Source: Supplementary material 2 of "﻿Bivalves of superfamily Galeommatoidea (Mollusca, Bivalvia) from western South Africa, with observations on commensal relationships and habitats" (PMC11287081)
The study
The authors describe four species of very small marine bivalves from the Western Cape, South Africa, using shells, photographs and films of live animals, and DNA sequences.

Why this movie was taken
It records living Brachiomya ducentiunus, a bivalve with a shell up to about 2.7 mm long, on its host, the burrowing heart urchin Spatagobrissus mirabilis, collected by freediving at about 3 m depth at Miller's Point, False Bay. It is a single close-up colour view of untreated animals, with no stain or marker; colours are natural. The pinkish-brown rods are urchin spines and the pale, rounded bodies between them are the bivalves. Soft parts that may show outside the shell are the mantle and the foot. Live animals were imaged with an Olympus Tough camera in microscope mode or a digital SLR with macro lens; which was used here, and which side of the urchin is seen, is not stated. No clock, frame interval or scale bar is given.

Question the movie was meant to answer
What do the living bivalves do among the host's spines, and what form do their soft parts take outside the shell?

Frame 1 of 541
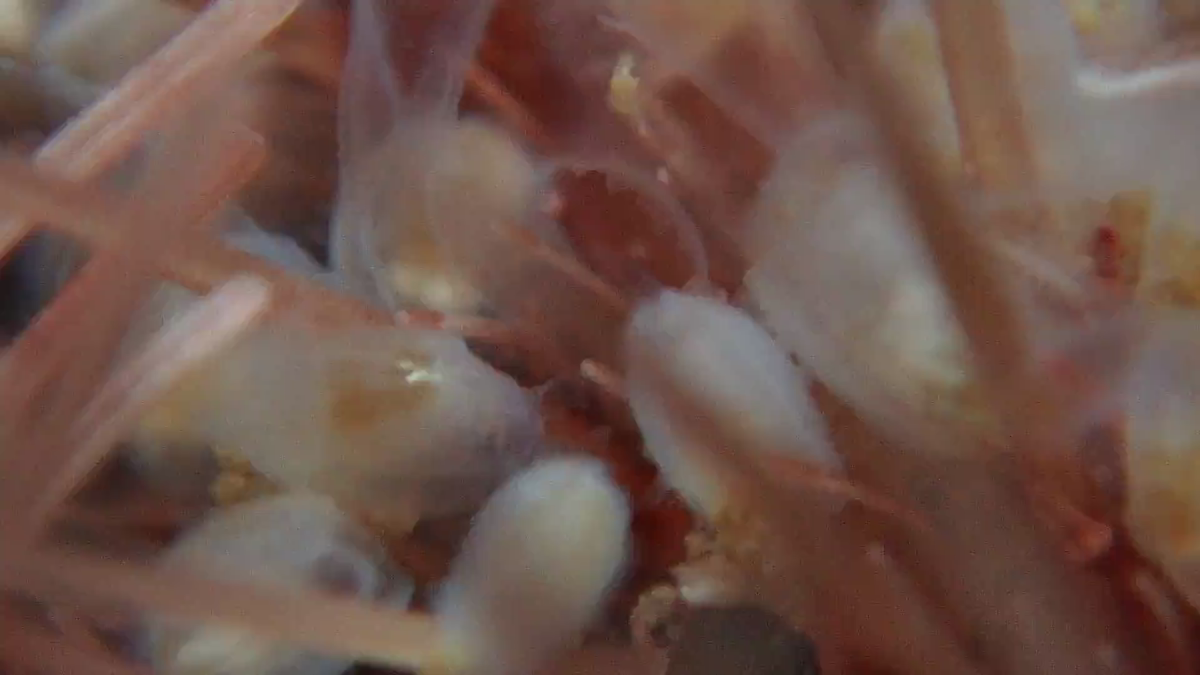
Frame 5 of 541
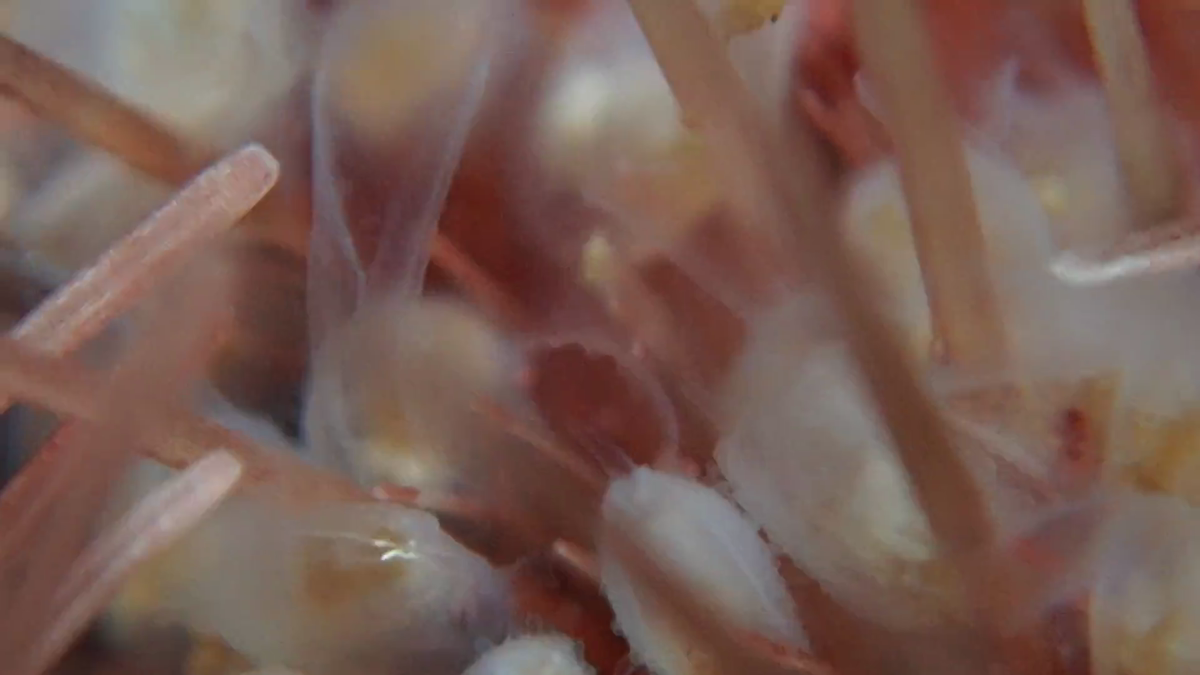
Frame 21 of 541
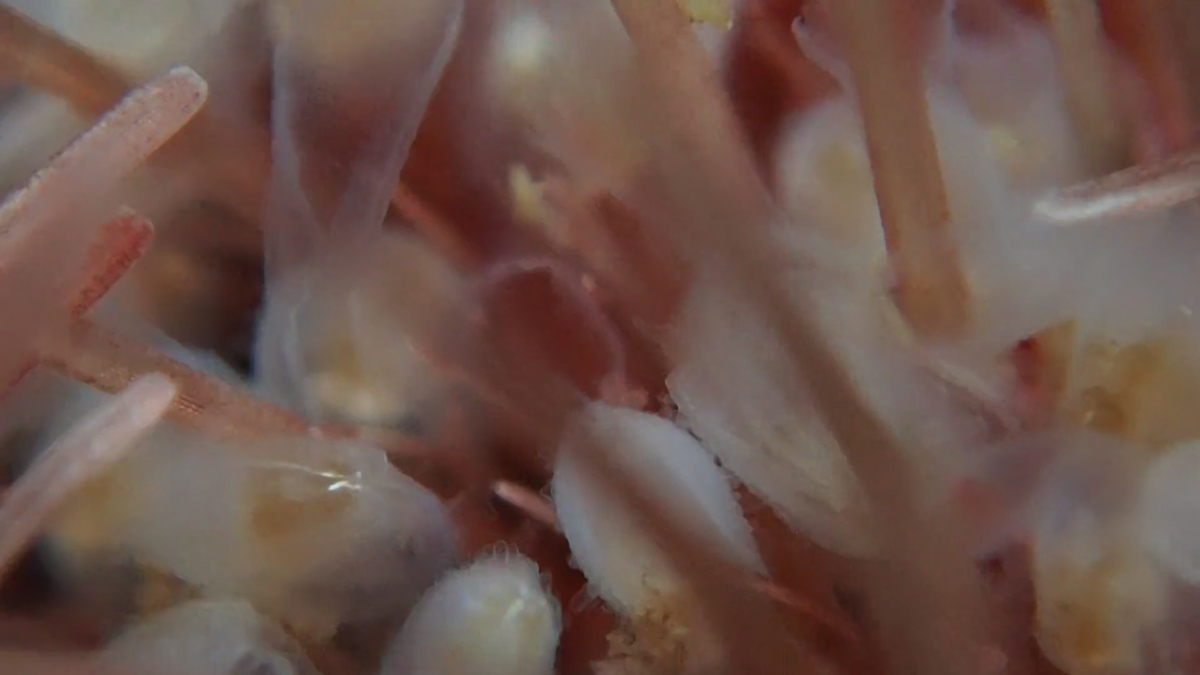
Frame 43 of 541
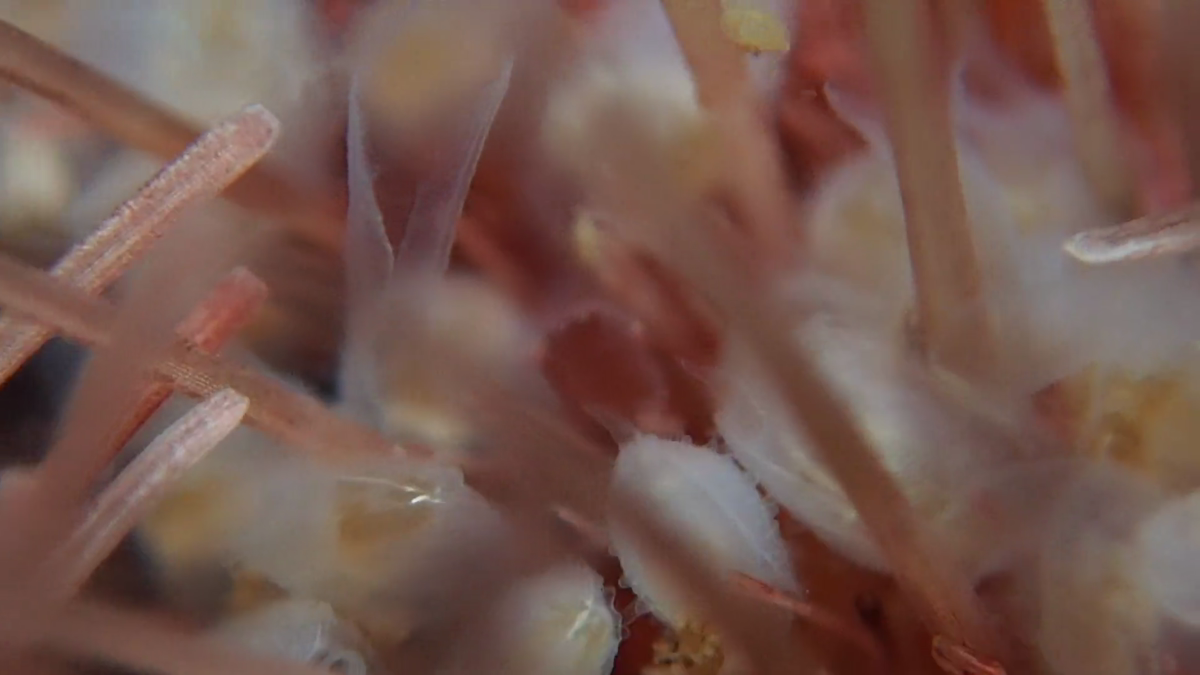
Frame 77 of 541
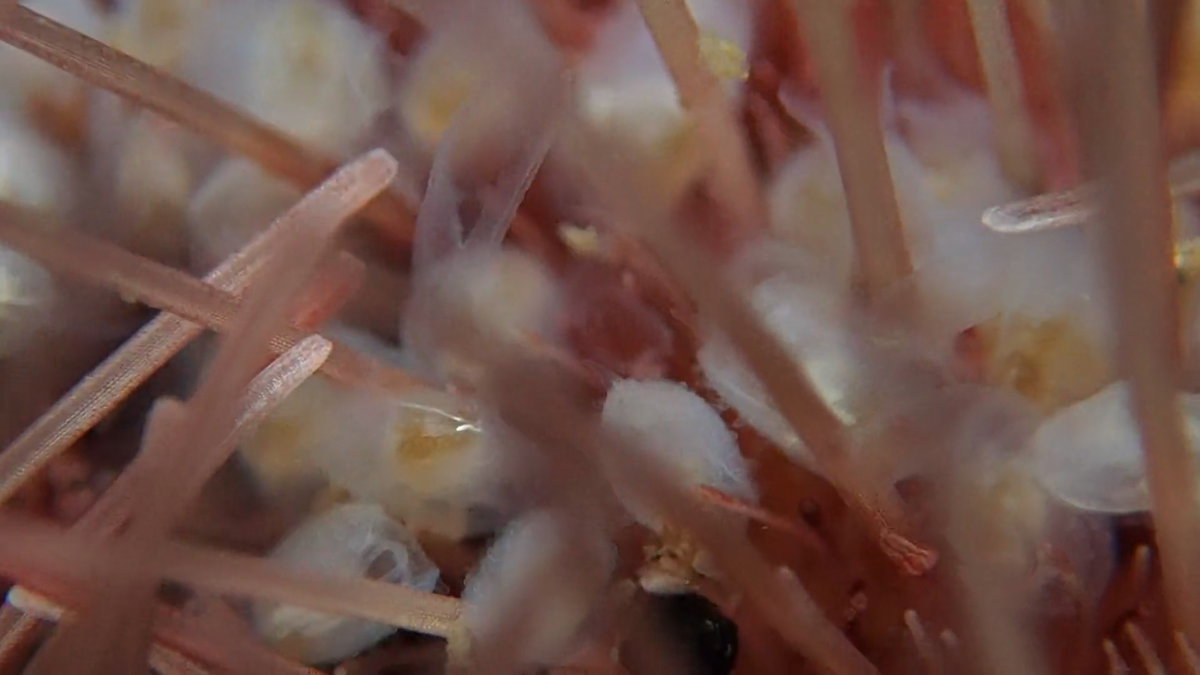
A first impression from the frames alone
The thin tube may open, crumple and flare again, so its mouth may have changed more than once. Seen: in frames 1-62 the membrane is a broad, open, scalloped disc with host red showing through. At 93-109 it is smaller, with a curled, crinkled rim. It is poorly visible or hidden for a long stretch, then is a narrow, thick-lipped ring near 415-433. It widens and thins through 448-494 and drops to a side or wall view by 510-541. The notes measured only the last widening; the early open and crumpled states suggest an earlier change. Known from other work: the heart-urchin commensal Waldo arthuri has a trumpet-shaped exhalant siphon (cited in the notes). Inference: this is a mantle siphon that flares and partly withdraws, perhaps around water or waste release. Viewpoint, focus and an uneven rim could account for some of the early difference, the owner is hidden, and a host tube-foot disc is not fully excluded.

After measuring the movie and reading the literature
A clam's mantle tube probably widens its mouth
In one film, the see-through tube of one tiny clam on a heart urchin turns away and later probably widens its mouth by more than the moving camera explains; the tube itself, most likely the clam's front hood, is already described in the paper.

One tube, in one film, was measured, and no other available movie shows this species. The claim is about that tube only.

Some commensal bivalves draw part of their mantle into a tube. Here a thin-walled, lilac-tinted tube with a round or oval mouth lies above a white bivalve. Late in the film it seems to run down from a blurred white bivalve with yellow contents. It is not lost in mid-film, as the first reader thought, but points away and is seen from the side.

The early 'collapse' is mostly the camera. The mouth falls from 172 to 100 pixels between frames 10 and 109, while the scene shrinks to about 0.72 of its size. Some 20% remains by hand. An automatic outline agrees on a 17% fall to frame 52 but fails from 62 to 109. The curled lip and folds at 93-119 are sharp, but soft focus before them could hide folds. A real narrowing is little better than even.

The late widening is stronger but not clean. Over about 434-494 the hand width grows 38%, an automatic wall-to-wall width 28% with a long plateau, and the dark opening about 45% on the outlines that overlay well. Feature matching of the surroundings gives no more than 5% change. A second check was less kind: distances between landmarks grew 10-13% in the first part of the window, so the view did change. Allowing for that leaves roughly 13-28%. Tilting a round rim cannot lengthen its long axis, but an uneven rim turning might account for some. I put a real widening at 72%.

The paper identifies the likely organ. The species has a 'large cowl, serrate on end' that 'can be greatly extended'; the genus has a large front inhalant-pedal siphon and a smaller rear exhalant one. The movie's legend says it highlights the cowl, and Figure 2F includes this tube in side view. The preserved holotype in Figure 1 also shows a frilled protrusion at one end. This favours the front cowl over the exhalant siphon suggested from Waldo arthuri, and a host tube foot is unlikely. I noticed nothing leaving the mouth; flow was not measured.

The other two movies show a different, free-living bivalve. A second tube in the main film looks slit at times and closed at others, but was not measured.

What is left beyond the paper is small: the cowl's mouth changes direction and probably width. Cause, function and speed are untested. A fixed camera and known frame rate would settle it.

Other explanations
1. Exhalant siphon (first reader's lead, Waldo arthuri). For: trumpet-shaped siphons exist. Against: in Brachiomya the exhalant siphon is posterior and smaller; this mouth is large, about as broad as the neighbouring shell. 12%.

2. Zoom, turning and focus only. For: zoom explains most of the early change; landmarks spread 10-13% in the late window; an uneven rim turning can look wider. Against: all three late measures exceed that stretch, and tilting a round rim cannot lengthen its long axis. 28% for the late change, 45% for the early one.

3. Host tube foot. For: spatangoids have disc-ended tube feet (established knowledge). Against: hollow, lilac like neighbouring mantles, seems to come from a bivalve. 6%.

4. Water or waste release. I noticed no particles leaving the mouth; flow was not measured. No evidence for it.

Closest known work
Nearest: PMC11287081 (opened; the source). Same species, same tube; its great extension is stated. Left as new: only the change in mouth width and direction over the film.

PMC3713335, Waldo arthuri (opened, passages): heart-urchin commensal with a trumpet-shaped facultative exhalant siphon and a mantle that can be fully retracted. Differs: that siphon is exhalant and its anterior end is thin and non-papillate.

Not opened: PMC9836502 and PMC5027776 (search openings only); Jespersen et al. 2004 on Brachiomya (cited by the source, not returned by my search).

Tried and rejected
White shell width as ruler: the shell turns. Particle-to-spine spacing as ruler across the film: it changed 86 to 120 px (109 to 175) without zoom (my reading of). Two-process matching: timed out. Automatic contour at 62-109, 458 and 464, and partly 440: overlays show it left the rim, so those values are not used. Landmark tracks after 482: the frill corner and yellow mass slid with a crossing spine. My first statement that the late scene changed by no more than 5%: withdrawn as a full account of the view change. 'Tube lost mid-film': wrong, it is in side view. Not possible here: true depth, frame interval, tracing the tube to its owner, a measured second tube.

